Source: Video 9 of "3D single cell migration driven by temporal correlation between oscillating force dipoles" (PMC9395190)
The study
The authors place fibroblasts at low density in a cell-derived matrix, a soft, porous, elastic protein meshwork left behind after a confluent fibroblast culture is lysed. They film single cells inside it, measure how the cells move and deform the matrix, and test drugs that act on the cytoskeleton.

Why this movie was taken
It is one of the drug experiments. The cell, an NIH3T3 mouse fibroblast according to the general methods (the caption does not name the line), is in matrix with 10 µM nocodazole, which depolymerises microtubules. The caption says the drug was added at time 0; it was added to the running experiment without removing the medium. Single panel, greyscale transmitted light (it looks like phase contrast), with no fluorescent marker. The texture around the cell is presumably the matrix. The printed clock is in hh:mm and runs from 00:00 to 12:00; the frame interval is not stated. Scale bar 25 µm. The first frame is much darker than the last.

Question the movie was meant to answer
How do the shape, position and movement of a cell in the matrix behave over time in the presence of nocodazole?

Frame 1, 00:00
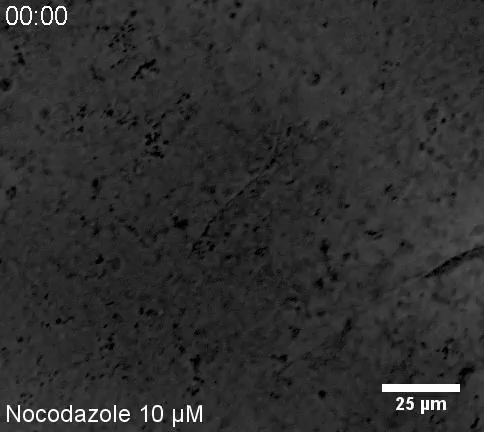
A fibroblast in a cell-derived matrix lives inside a soft, elastic mesh of proteins, typically rich in fibronectin and collagen, which it grips through integrin adhesions and pulls on with actomyosin. In such matrices fibroblasts are usually spindle-shaped, with a long protrusion at the front and a tapering tail. Actin drives protrusion and contraction, while microtubules support long extensions, deliver membrane and adhesion regulators, and help keep front and rear distinct. Nocodazole binds tubulin and removes most dynamic microtubules, generally within tens of minutes. In other cell types this also frees GEF-H1, which activates RhoA and raises contractility (breast cancer cells, PMC7399486). The experiment therefore asks whether the cell can hold its elongated shape and keep moving in one direction without microtubules, perhaps under higher tension.

At drug addition the microtubules are presumably still largely intact. The clearest candidate cell is only partly in view at the right edge: a slender body narrowing to a fine tip that points into the field, consistent with a polarised spindle, though one frame cannot say whether that tip leads or trails. The thin strand crossing the middle, about 45 µm long, could be a matrix fibre bundle or a cell process. The surrounding granular texture is probably matrix with residual debris.

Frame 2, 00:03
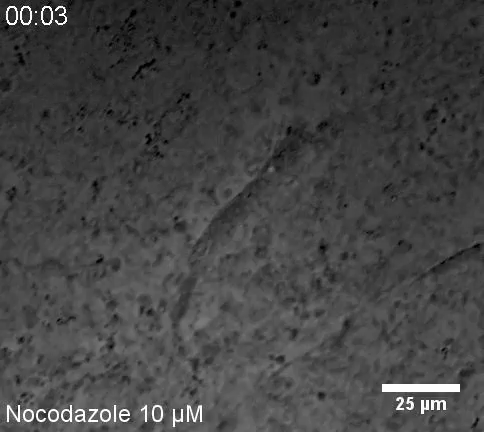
The fibroblast under study is probably the long, spindle-shaped cell now visible across the middle of the field, still stretched along the matrix three minutes into nocodazole. It reaches roughly 75 µm if the darker segment beyond a pale gap at its lower end is part of the same cell; that segment could instead be a process at another depth, or a neighbour. A cell cannot plausibly spread this far in three minutes, and the whole field changed in brightness and focus, so the cell was almost certainly already there. This corrects the first note: the central strand coincides with the cell's upper-left margin, so it was probably the cell's edge, and the cell at the right is not the clearest candidate.

Drug entry and microtubule loss have probably only begun, so this elongated shape serves as a near-baseline. Neither retraction nor net movement can be read from this pair, and front and rear remain unassigned.

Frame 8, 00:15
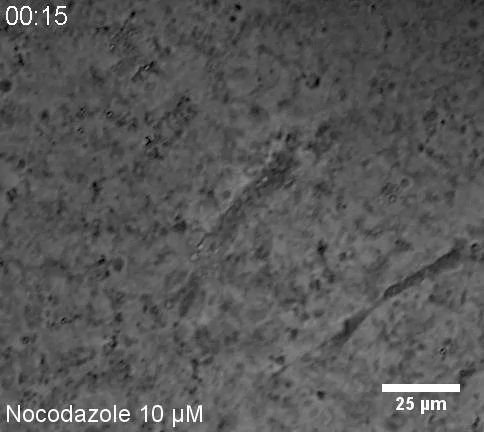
The right-hand fibroblast is still anchored by its tip 15 minutes into nocodazole, so microtubule loss, likely under way, has not yet freed or collapsed its long process. From 00:09 to 00:12 a thicker body comes into view behind the slender process, and by 00:15 its blunt end seems to lie about 7 µm inside the field. This could mean the cell is drawing its rear forward, with actomyosin contracting against an anchored front. However, the contrast and focus of the whole field change over the same minutes, so rear shortening is not established. The tip and the swelling behind it were there at 00:03 and have barely moved. A thicker shoulder along the strand lies slightly nearer the swelling at 00:15, which could be cytoplasm shifting toward the tip.

The central cell stays in place and elongated; its fading at 00:15 fits a focus change better than retraction. The 00:03 note was probably too quick to set the right-hand cell aside: it is again a strong candidate for the cell under study.

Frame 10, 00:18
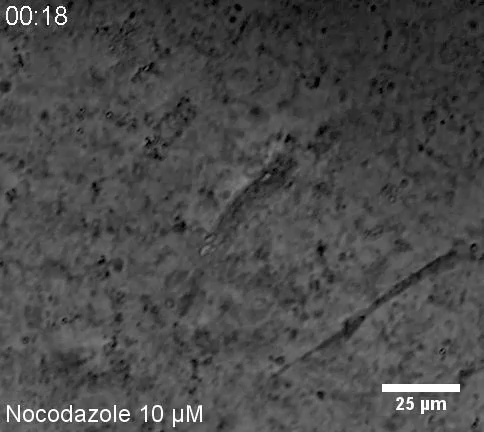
The right-hand fibroblast is still anchored at both ends and stretched through the matrix, so 18 minutes of nocodazole has not collapsed its shape. Its tip and the swelling behind it sit where they were, and the whole cell can now be followed as a continuous slender strand about 70 µm long. The thick body of 00:15 looks narrow again while its upper end shifts by at most about 2 µm, which favours a change of focus over a rear being drawn in.

The central cell's margin is distinct again, supporting a focus change at 00:15 rather than retraction. Small refractile granules at its lower end lie about 3 µm nearer the cell body, while nearby matrix particles stay put. That could be an early contraction of this end, or vesicles moving within it, but one step is not enough to decide. Neither cell shows clear translocation, and whether its microtubules are gone cannot be seen here.

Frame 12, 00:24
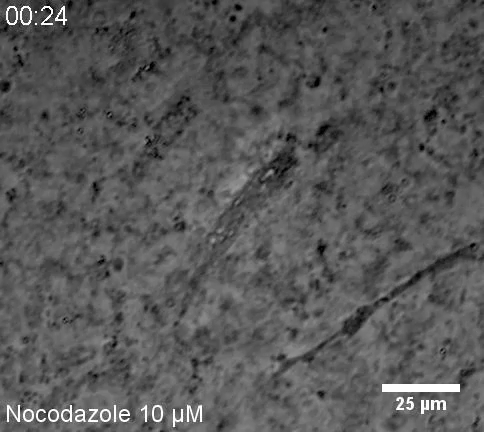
Granules inside the central fibroblast's lower process keep shifting toward the cell body, while the process itself stays extended. The refractile cluster, compact at 00:18, has moved about 5 µm along the cell's axis by 00:24 and spread out. The pale gap beyond it now reads as a continuous taper ending near where the darker segment ended before. That segment is therefore probably part of this cell, which spans about 70 µm, and the granule shift I offered at 00:18 as possible end contraction now looks more like movement within the cell. At roughly 1 µm/min net, it is much slower than typical motor runs on microtubules, so slow drift with contracting or flowing cytoplasm is plausible, though interrupted transport would also fit.

The right-hand fibroblast keeps its tip in place. Its swelling looks broader and its upper strand now traces farther, to the field edge, which may be focus. Neither cell has clearly translocated, so elongation persists 24 minutes into treatment.

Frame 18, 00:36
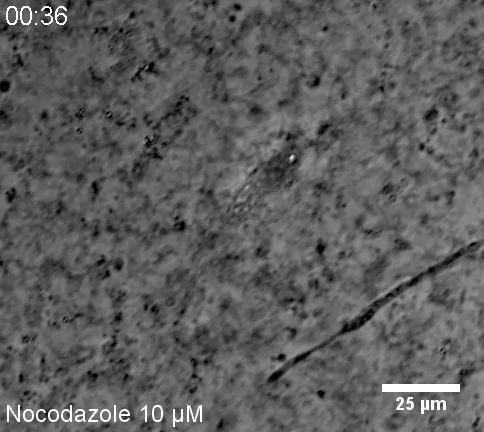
The central fibroblast is probably withdrawing its lower process, the first substantial shape change in this cell. The process fades step by step from 00:27 and is no longer traceable at 00:36, leaving a visible cell of roughly 30 µm. The granule cluster travels about 13 µm toward the upper end, still near 1 µm/min, and the bright granule ahead of it moves about 9 µm the same way. This steady, shared direction while matrix particles stay sharp and in place favours retraction, although a cell sinking out of focus would also hide its process. The granule drift I read at 00:24 as movement within the cell was therefore probably the start of this withdrawal.

Actomyosin contraction freed by microtubule loss could drive it, but ordinary tail retraction would look similar, and the upper end has not clearly advanced.

The right-hand fibroblast remains stretched: its swelling slims along the strand and its tip, now better defined, shifts outward by at most 2 µm. The two cells thus differ at the same drug exposure.

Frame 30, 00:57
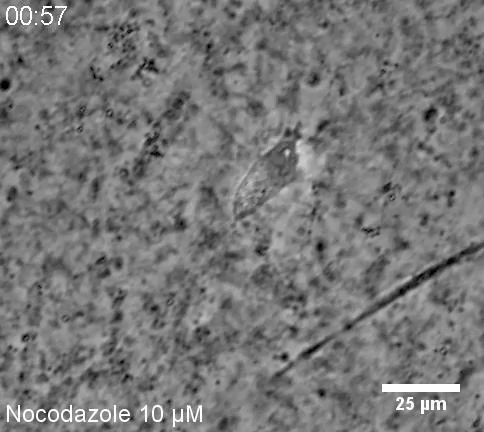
By 57 minutes the central fibroblast has settled into a short, broad form and stopped withdrawing: it is about 35 µm long, half its early span. Its lower taper is briefly traceable again at 00:42–00:45, so focus exaggerated its loss at 00:36, but the long process does not return. The lower end and bright granule then stay within a few micrometres, so shortening has given little net translocation. Losing microtubule support while actomyosin stays active would explain a compact cell that does not advance, though an ordinary pause would look similar. Short spikes at the upper end could be filopodia or retraction fibres. The brightening beside it probably marks a thicker, rounder edge, although a bleb cannot be excluded.

The right-hand fibroblast keeps its long strand, which becomes straighter as its swelling flattens and the thickest part lies farther toward the field edge. Cytoplasm may be flowing that way in a process under tension. Its tip thins and recedes about 2–3 µm, too little to call retraction.

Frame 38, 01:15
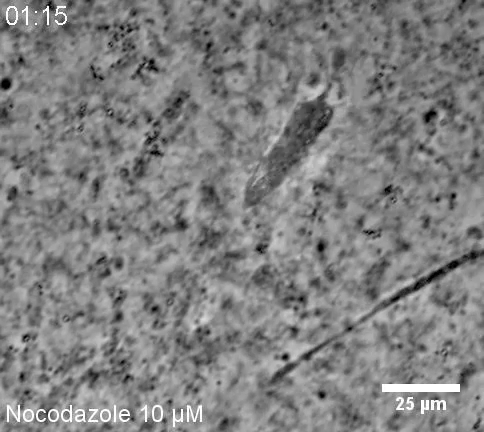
The central fibroblast has started moving again, front first, so actin-driven protrusion can still push it through the matrix after more than an hour in nocodazole. Its upper end stays put until 01:00, then advances about 12–15 µm by 01:09, roughly 1.5 µm/min, before slowing. The lower end follows by only about 5 µm, so the cell lengthens from 35 to about 44 µm while its body shifts the same way. Meanwhile the matrix ahead of the front is drawn about 1 µm back toward the cell, while matrix on the far side of the field moves less than 0.1 µm. The new front is therefore probably adhering and pulling as it extends, although smaller shifts at the field edge suggest the right-hand cell contributes. Cytoplasm squeezed forward by actomyosin could also help.

This corrects the 00:57 note: the compact shape was a pause, and the withdrawn process was probably the tail. A dark patch beyond the front at 01:15 could be a new process or something out of focus.

The right-hand fibroblast stays stretched; its slight bowing and roughly 2 µm tip advance suggest small tension changes, not migration.

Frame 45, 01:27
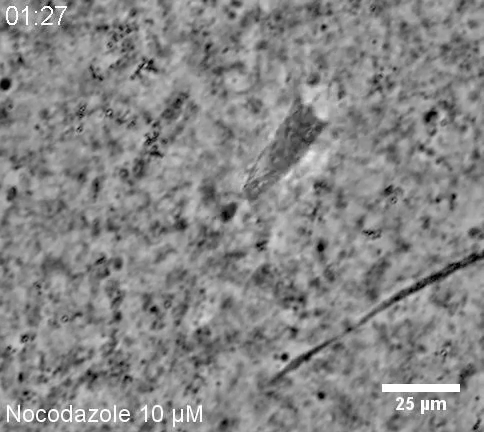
The central fibroblast keeps protruding but its protrusions do not last, so its advance has stalled. From the leading end it sends out a dark process about 14 µm long by 01:18, most of which is gone by 01:21, while another points out beside it. A knobbed process of about 11 µm follows from the opposite corner at 01:24 and has gone by 01:27. The patch noted at 01:15 was probably the end of such a process. Then the front edge draws back 5–8 µm and becomes concave between two corners, as expected if actomyosin pulls on an edge held at its ends. The rear moves up only about 3 µm, leaving the cell near 36 µm long.

Without microtubules to stabilise one protrusion, each may fail under contraction, though rapid probing also occurs in untreated cells. A dark knob just beyond the rear at 01:27 could be a process from that end, hinting at weakened polarity, or debris.

The right-hand fibroblast stays stretched and anchored.

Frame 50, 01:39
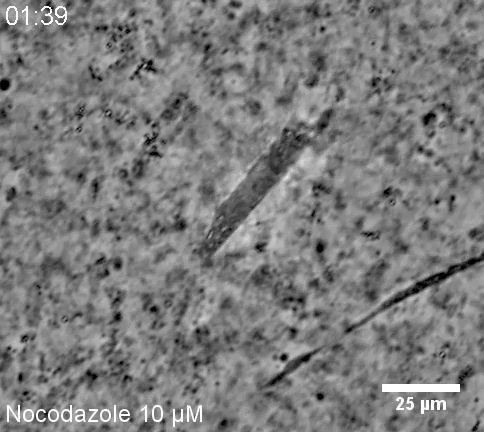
The central fibroblast has reversed polarity: its former rear is now the leading end and is heading back toward the side from which it withdrew its tail an hour ago. This end pushes out about 25 µm, nearly all of it between 01:27 and 01:33, at roughly 4 µm/min, then holds. The old front recedes about 7 µm over the same period, so the cell narrows and lengthens from about 35 to 52 µm and its body starts to follow.

The knob beyond the rear at 01:27 lay on this path and was probably the first process of the new front. Refractile vesicles move into this end, consistent with cytoplasm flowing in. With microtubules presumably depolymerised, actin protrusion at one end and actomyosin contraction at the other could still swap roles, though untreated cells may also reverse. The dark knob left near the old front corner could be an anchored retraction remnant.

The right-hand fibroblast is beginning to divide its contents: the middle of its long process thins until it is barely traceable at 01:39, while cytoplasm collects on the body side and in the tip piece, whose end shifts outward by only about 3 µm.

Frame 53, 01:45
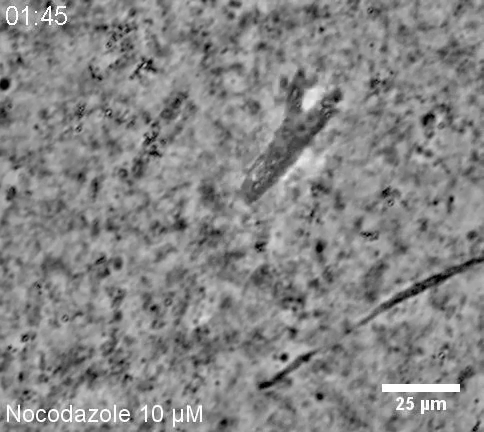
The central fibroblast swaps its ends again: the front it built by 01:33 collapses, and the older front reopens. The lower end withdraws about 23 µm in two nearly equal steps, roughly 4 µm/min, as fast as it grew, and its vesicles come back with it. A faint granular trail beyond it at 01:42, gone by 01:45, could be retraction fibres or a thin out-of-focus process. Meanwhile the opposite end forks into two processes reaching roughly 8–17 µm beyond the earlier edge. One is first seen as a dark patch at 01:42. The other extends past the knob of 01:39, so that knob was probably a live process, not a remnant. The cell shortens to about 45 µm.

The 01:39 reversal was therefore a short excursion. Matrix beyond the reopened end shifts about 0.4 µm toward the cell, as if the new processes grip and pull. Simultaneous collapse and regrowth fits contraction driving cytoplasm toward the other end, or coupled Rho and Rac activity, with no microtubules to stabilise either front.

The right-hand fibroblast's process loses visible continuity: a gap opens in its thinned middle by 01:45, leaving the still-anchored tip as a separate spindle, unless a thread too fine to see still joins them.

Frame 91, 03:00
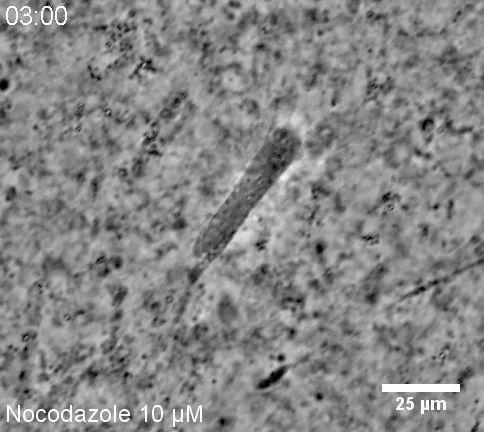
The central fibroblast alternates between its two ends in a fairly regular beat, going nowhere. The fork of 01:45 collapses by 01:54 and the lower end creeps out a few micrometres around 02:00. Upper processes follow from 02:12 to 02:24, then a lower one of about 10 µm at 02:30, then a broad upper lobe at 02:42–02:45. From 02:48 the lower end drives out about 30 µm in 12 minutes, at least 2.5 µm/min, filling with granular cytoplasm, while the upper end rounds off and draws back 7–9 µm. Each end thus extends about every half hour, out of step with the other, as expected if contraction at one end is followed by protrusion at the opposite one.

The matrix shows the pull: beyond the retreating upper end it moves 1.0–1.4 µm toward the cell during the last drive, and below the lower end about 0.4 µm the opposite way, while distant matrix stays within 0.1 µm. Alternating contraction without microtubules to stabilise one front would explain this, though RhoA is not reported here.

The right-hand fibroblast's body-side strand recedes about 15 µm from the gap, and the anchored tip piece shortens into a separate spindle, so the process has probably severed.

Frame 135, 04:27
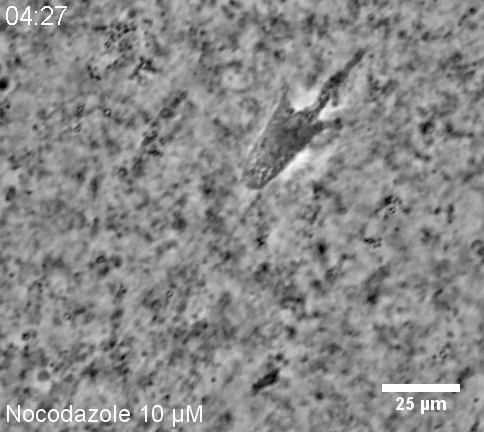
The central fibroblast abandons its third-hour front, swaps ends once more, then pauses. By 03:15 the lower end has withdrawn about 20 µm, at least 1.3 µm/min, while the upper end reopens as separate processes, one reaching about 25 µm at 03:18, with a concave edge between them, as when actomyosin pulls between anchored corners. Matrix beyond this end moves a further 0.7–0.9 µm toward the cell by 03:12.

From about 03:30 to 04:06 the half-hour beat largely stops and the cell stays near 30 µm, apart from a thin lower process at 03:51–03:54. The matrix stays drawn in, relaxing by only about 0.3 µm, so the compact cell probably keeps its grip. Activity then resumes with a roughly 10 µm knobbed lower process at 04:15, gone by 04:27, and an upper process that reaches about 25 µm. Competition between ends, with contraction emptying the loser and no microtubules to stabilise the winner, would explain this.

The right-hand fibroblast's body-side strand recedes nearly out of view by 04:00. The spindle left behind still changes shape where its tip was anchored, as a severed but living fragment might.

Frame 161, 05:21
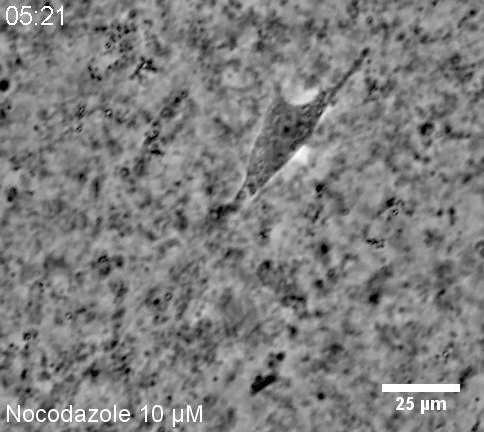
The central fibroblast keeps protruding vigorously but gets nowhere, because its processes fail almost as soon as they form. The long upper process is nearly gone by 04:45 as the opposite upper corner sends out about 20 µm. By 04:54 that one has collapsed and the first is out again along the same line, staying until 05:03, when the second joins it. They then alternate: the first shortens by more than 20 µm by 05:09 while the second holds, and the second collapses by 05:15 as the first refills. At 05:21 the first is long again while the lower end extends a knobbed process, so the cell spans about 70 µm, yet its body has shifted only a few micrometres.

At least three sites compete. Over this hour matrix beyond both ends moves toward the cell, by about 0.4–1 µm above and 0.6–0.9 µm below, while distant matrix stays within 0.1 µm. The cell therefore pulls on both sides at once, so contraction and adhesion clearly survive; with balanced pulls and no microtubules to stabilise one process, it stays put. Regrowth along one line suggests a matrix fibre or opened track. The persistent concave edge fits tension between anchored corners.

The small dark spindle below, the right-hand cell's probable remnant, changes outline without migrating.

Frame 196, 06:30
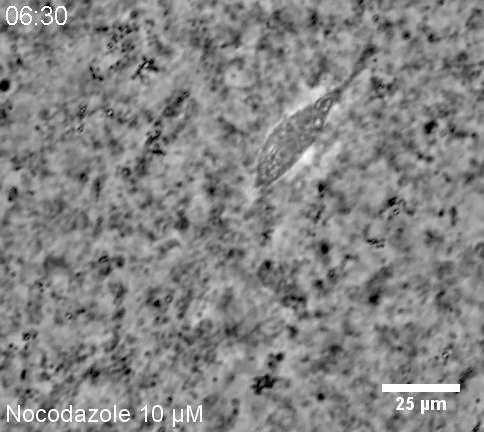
The central fibroblast loses its processes, lets the matrix go slack, and then pulls itself into a spindle with a single process, at least for now. By 05:33 it has lost the lower process while both upper ones are out. By 05:45 both upper processes have collapsed, the longer one shortening by about 20 µm at 1.7 µm/min or more, leaving a cell near 34 µm long. Matrix beyond the upper end is almost still until 05:36. It then springs away from the cell, by 0.5–0.7 µm by 05:48 and 1–1.8 µm by 06:18, while distant matrix stays within 0.1 µm. The collapse therefore relieves pull on the matrix, probably because adhesions let go under contraction or tension falls; it is not simply a stronger squeeze.

The cell then stays compact for about half an hour. Its unused upper corner rounds away by 06:18, erasing the concave edge, again as if anchorage there is released. By 06:30 an 18 µm process has regrown along the old line, ending within about 2 µm of its 05:21 tip, which strengthens the matrix-track idea. The body extends about 7 µm toward it, but the rear advances only about 3 µm, so this is polarisation more than migration.

The small spindle below becomes irregular and clumped, perhaps a dying fragment or debris.

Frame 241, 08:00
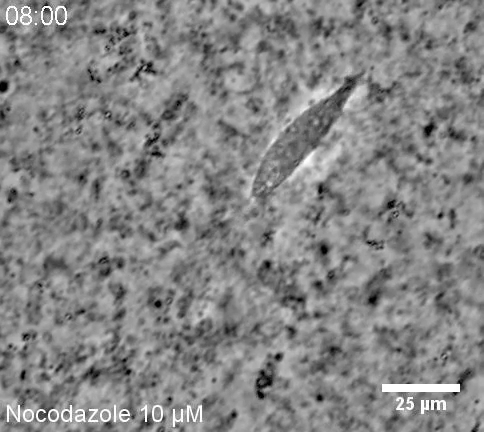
The central fibroblast now seesaws along one axis: as one end extends, the other usually withdraws, and the body goes nowhere. The upper process is gone by 06:42, while the lower end pushes out about 13 µm and fills with vesicles. The upper process returns at 06:48 and persists as the lower end empties, then shortens by 07:03. The lower end extends again at 07:15, the upper at 07:24–07:30, the lower at 07:36, both at 07:45, and the lower once more at 07:51. The gap between lower extensions shrinks from about 33 to 21 to 15 minutes, so the swaps become quicker and do not keep a fixed period. Length swings between about 40 µm, when both ends are in, and 60 µm, when both are out, so contraction emptying one end as the other fills is only part of the coupling.

The competition among several sites has reduced to two opposed ends, so the single-process polarity I read at 06:30 was only one phase of this alternation. Without microtubules, each front may form by actin assembly but fail as contractility, perhaps RhoA-driven, builds there. By 08:00 the lower end is only about 4 µm from its 06:30 position, so sustained shape change yields almost no migration.

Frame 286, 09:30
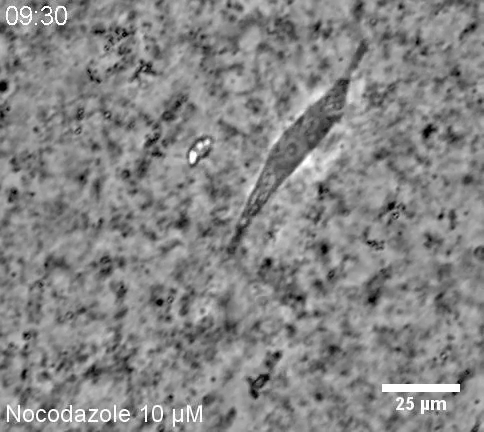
The central fibroblast keeps probing with its lower end in short bursts and only late in the interval holds both ends out, stretching into its longest spindle so far. At 08:12 both ends shoot out together, to about 70 µm, and the lower one is lost within six minutes. Further lower processes appear at 08:24, 08:39, 08:54 and 09:06–09:12, roughly every 12–15 minutes, each shrinking before the next. The upper process also lengthens and shortens by about 10 µm, often alongside the lower one. From 09:21 both stay out, with vesicles entering the lower end, and the cell spans about 80 µm while its body stays nearly in place.

Growth at one end therefore no longer empties the other, so the alternation of the seventh hour was a passing phase. The matrix is drawn in from both sides, 0.5–1.8 µm above and 0.3–0.5 µm below, while distant matrix moves less than 0.2 µm. The cell is thus pulling against itself through two adhering fronts, which can explain why it lengthens without moving. It also shows that a long, thin shape does not need intact microtubules, if they remain depolymerised, perhaps because matrix fibres guide it. Drug losing effect after nine hours could also permit this; it cannot be seen here.

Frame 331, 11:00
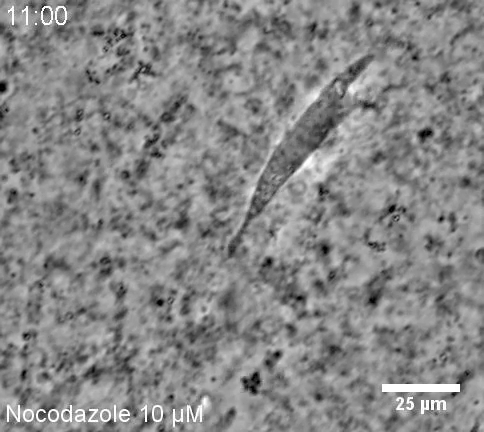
The central fibroblast keeps cycling its lower end while mostly holding an upper process, so the two-fronted state of 09:30 does not last. The lower end withdraws about 15 µm by 09:45, is out again at 09:54, withdrawn at 10:00–10:06, and then drives out about 16 µm as a broad, dark tip by 10:12–10:18, while the upper process shortens. By 10:30 the roles swap: the lower end pulls back about 15 µm as the upper one gains a similar length. The lower tip is out once more by 10:36, so its extensions recur about every 20 minutes. A third process of about 15 µm leaves the other upper corner at 10:27–10:30 but has gone soon after, with only a thin strand there at 11:00.

Opposition is again imperfect, since both ends are out at 10:45 (nearly 90 µm) before the upper one loses about 12 µm. Local contraction of each process, loosely linked through shared cytoplasm and tension, fits better than a strict switch. Actin-driven protrusion remains vigorous at eleven hours, yet the body barely moves and the lower tip returns to within about 2 µm of its 09:30 position. Without microtubules, if still absent, no front lasts long enough to carry the cell.

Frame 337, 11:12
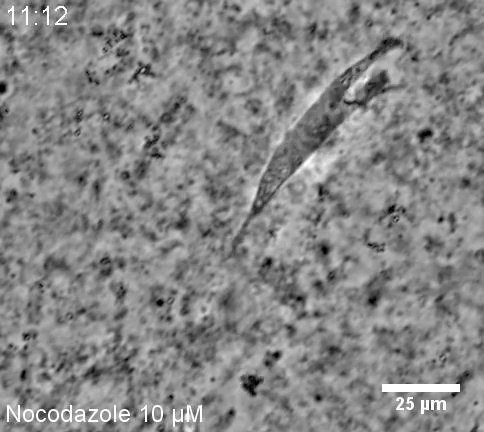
The central fibroblast swings back toward its upper end and builds two fronts there in succession. The main upper process advances about 10 µm by 11:06, roughly 2 µm/min. It then holds its reach, its tip slightly widened and bent, while vesicles spread into the neck behind it, as expected if cytoplasm flows into an actin-built extension. Only after it stalls does the other upper corner regrow, from a faint strand at 11:06 to a broad, dark lobe of about 15 µm by 11:12, with a fine spike beyond. Its rough outline suggests a ruffling, lamellipodium-like protrusion, perhaps using attachments left by the earlier process there, though a bleb or a lobe coming into focus is possible.

As the main upper process advances, the lower one empties to a faint thread over its last 10 µm or so, then is traceable again by 11:09, ending within a micrometre or two of where it began. It was probably drained without losing its anchorage. The cell thus stretches from about 79 to 87 µm. Its body barely shifts, which again favours locally controlled processes over a strict two-end switch: with microtubules presumably absent, neither upper front has suppressed the other.

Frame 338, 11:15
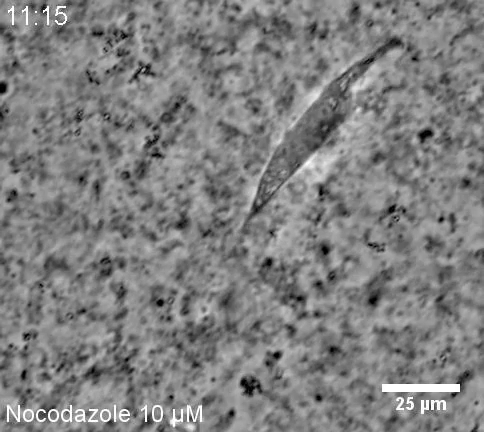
The central fibroblast loses its second upper front as quickly as it made it, and it draws in its lower process at the same time, so contraction now dominates at two separate sites. The broad lobe of 11:12 collapses within three minutes, a loss of roughly 15 µm at about 5 µm/min. It leaves a granular patch and a short dark strand where its spike lay. This strand could be an anchored retraction fibre, or a matrix fibre the lobe had been following. The lower tip recedes about 10 µm, shortening the cell from 87 to about 79 µm.

The main upper process slims but keeps its tip within a micrometre, probably because adhesions hold it, while the body widens slightly near the lost lobe, as if receiving returned cytoplasm. Actomyosin pulling on weakly attached processes would explain why only the best-anchored one survives. Such a brief lobe could also have been a large bleb, but nearby matrix stays sharp, so simple defocus is less likely. The body still does not move.

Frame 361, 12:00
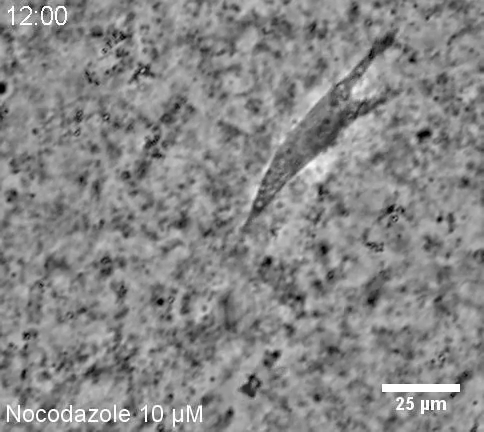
The central fibroblast ends the movie still shuffling cytoplasm among three processes. By 11:24 the main upper process has narrowed to a faint strand with a dark lump at its base, while the other upper corner reopens and the lower end pushes out about 9 µm. The second upper process peaks near 20 µm at 11:36 and shortens by 11:42 as the main one refills along its old line, then regrows by 11:45 so that both stay out. Contraction probably emptied the main process without breaking its anchorage, though focus could exaggerate the thinning. Some regrowth I attributed to a matrix track at 05:21 and 06:30 may therefore have been refilling of a surviving thread.

The lower end holds until 11:45, then retracts almost to its 11:15 position, leaving a forked cell about 79 µm long. The body barely moves. After twelve hours in nocodazole, protrusion still works, and the matrix remains drawn in toward both ends, so adhesion and contraction do too. What is missing is one lasting front. Nocodazole-treated T cells likewise show unstable polarity and short-lived processes (PMC2808253), consistent with microtubules normally stabilising polarity, although without an untreated cell here this movie cannot prove it.

